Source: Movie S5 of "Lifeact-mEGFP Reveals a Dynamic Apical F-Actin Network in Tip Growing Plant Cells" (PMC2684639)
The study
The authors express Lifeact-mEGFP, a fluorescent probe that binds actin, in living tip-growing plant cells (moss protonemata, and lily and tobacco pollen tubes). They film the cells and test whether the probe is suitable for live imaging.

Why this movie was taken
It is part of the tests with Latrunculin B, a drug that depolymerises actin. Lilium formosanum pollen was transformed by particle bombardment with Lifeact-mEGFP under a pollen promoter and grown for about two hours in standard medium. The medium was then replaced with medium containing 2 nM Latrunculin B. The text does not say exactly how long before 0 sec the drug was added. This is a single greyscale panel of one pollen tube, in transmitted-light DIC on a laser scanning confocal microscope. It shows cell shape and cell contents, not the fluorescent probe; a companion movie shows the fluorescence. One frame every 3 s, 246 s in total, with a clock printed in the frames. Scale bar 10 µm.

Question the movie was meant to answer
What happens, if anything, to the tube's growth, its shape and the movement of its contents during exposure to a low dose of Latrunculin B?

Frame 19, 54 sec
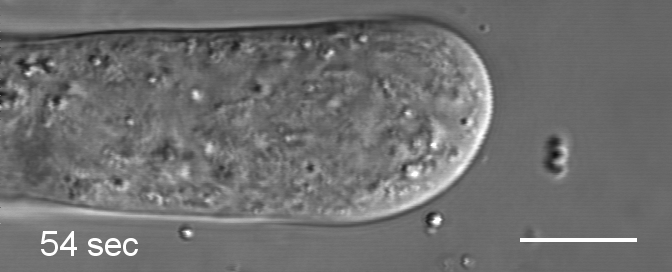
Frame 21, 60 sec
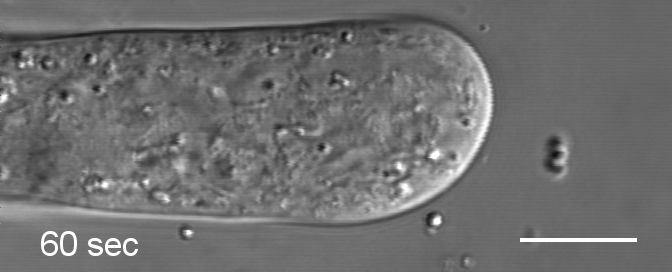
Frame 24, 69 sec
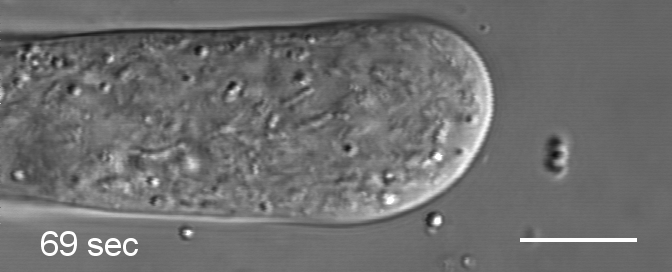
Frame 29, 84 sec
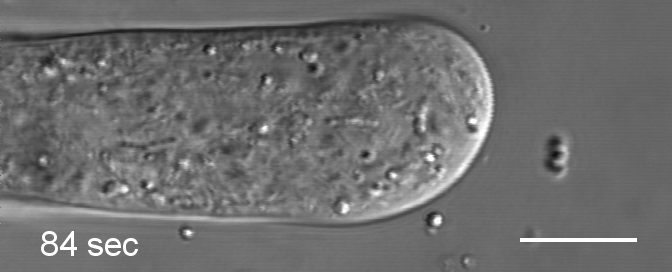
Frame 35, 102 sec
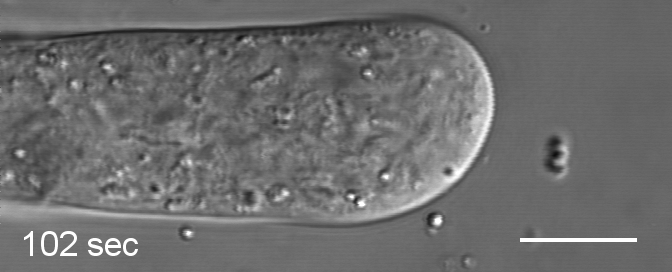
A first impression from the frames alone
The flanks exchange transport direction repeatedly instead of holding a reverse fountain. Seen: one flank carries fast rearward runs at 54-69 s. The opposite flank carries the return stream at 84-114 s, which stalls by 135 s and reverses tipward by 147 s. At about 162 s the first flank drifts rearward, and by 174 s the reversed lane has turned rearward again. Known: lily streaming normally has a stable polarity set by actin bundle orientation. Inference: lanes switching within tens of seconds imply that cables turn over, that short mixed-polarity filaments compete, or that a three-dimensional circulation rotates about the tube axis so that one plane cuts different arms. The last idea would need no repolarised actin at all.

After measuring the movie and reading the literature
Slow streaming reverses direction in drugged pollen tube
In one lily pollen tube that had nearly stopped growing in a low dose of an actin-dissolving drug, the contents along each side just behind the tip crept backward and forward in spells of roughly half a minute to a minute, while the centre mostly crept forward.

What cannot be tested comes first. There is one treated tube, no untreated DIC movie, no washout and no volume series, so neither drug causation nor mechanism can be decided. The untreated movies opened are fluorescence only and gave no usable streaming measurement.

A growing pollen tube runs a reverse fountain: tipward along the cortex, back through the centre. This tube had nearly stopped, advancing about half a micrometre in 246 s.

Seen: just behind the dome, transport along each flank reverses. In DIC the top flank is rearward at about 30-75 s, then mostly tipward, rearward briefly near 180-189 s and tipward again; the bottom is rearward at 48-117 s, tipward at 129-186 s, rearward near 195-210 s. In 15 s bins where DIC and the simultaneous fluorescence both show motion, they agree in sign in 10 of 11 (top, three sign changes) and 6 of 9 (bottom, two changes). The bottom is thus less secure. Debris shows no such motion.

Several things count against the reader's stronger version. Runs are slow, mostly under 0.3 µm/s. The last bottom reversal comes at 195-210 s, not 174 s. The top's 162 s reversal is weak. 'Exchange' is not supported: the flanks are uncorrelated (r 0.08) and the apparent delay is within chance (p 0.19). Traffic is mixed, and tests on whole tracks are marginal or negative in the front flanks (p 0.18, 0.067). Not all lanes reverse: the core is tipward in 10 of 10 agreed bins and the rear bottom lane in 6 of 6.

Inferred: wandering transport on a disordered network is the simplest account, since S6 and Figure S1 show short, unaligned filaments. But the brightest apical actin does not predict flow (r -0.06). The steadily tipward core, opposite to a reverse fountain's centre, and the moment when top, core and bottom all go tipward (120-135 s) leave room for a tilted or inverted three-dimensional circulation. Growth arrest without drug is also a live confound: undrugged, non-growing Lifeact tubes stream without a fringe.

The paper already reports that streaming continues but is no longer a reverse fountain. Individual reversals are known in untreated root hairs. What remains new is a timed measurement in one tube, of modest interest.

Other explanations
1. Persistent but inverted or tilted three-dimensional circulation whose axis wanders through the imaged plane (about 35%, could coexist). FOR: core steadily tipward, opposite to the centre of a reverse fountain, with both flanks rearward around 45-75 s in DIC; all three front lanes tipward at 120-135 s in both channels, so balancing return must lie out of plane if organelles trace bulk flow (inference). AGAINST: top-to-bottom lag not significant (p 0.19); no volume data.
2. Growth arrest or Lifeact expression rather than the drug (about 10%). FOR: Lifeact tubes stopped without drug still stream and lack a fringe. AGAINST: text says this tube was growing and reacted to the drug.
3. Steady mixed traffic sampled unevenly (about 5%). FOR: opposite-going particles coexist, per-track tests marginal. AGAINST: both channels and adjacent windows share sign changes; the channels share organelles, so this excludes matching noise better than it excludes sampling.
4. Drift or focus artefact (under 2%): debris stable.

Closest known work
Nearest: PMC2684639 (source, passages and figures opened): same tube, already reports that streaming continues without a reverse fountain. Left as new: only the measured timing, sign changes, slow speed and steady tipward core in this one tube.
PMC3953408 (passages opened): in Arabidopsis root hairs single mitochondria turn round on actin loops, straight cables or with no visible bundle; similar reversals but untreated and per organelle, not per lane.
PMC11211427 (passages opened): vegetative nucleus moves forward and backward with surrounding streaming in pollen; different cargo, no lane analysis.
PMC7744591 and PMC4287052 (reviews, passages opened): reverse fountain requires organised actin; growth is more drug-sensitive than streaming.
PMC10346980 (abstract only): actin drugs leave residual wobbling of lipid droplets.
Vidali 2001 and Gibbon 1999, the primary Latrunculin papers, were not opened and may describe such streaming.

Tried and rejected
Apical actin asymmetry predicting flank flow: r -0.06 at zero lag, at most about 0.2 in size at any lag. Antiphase exchange: r 0.08. Travelling top-to-bottom rotation: lagged r 0.60, p 0.19. Per-track statistics as proof of reversal: front flanks p 0.18 and 0.067. Particle matches include many chance ones (29 per unrelated frame pair vs 45 real), so counts are supporting only. S3 control gave unstable core velocities; S2 viewed, not measured. First particle script gave no output. An earlier idea that the rear bottom lane reversed at 180-195 s rests on particles (27 back, 4 forward) and DIC (-0.17) but not fluorescence (-0.03).

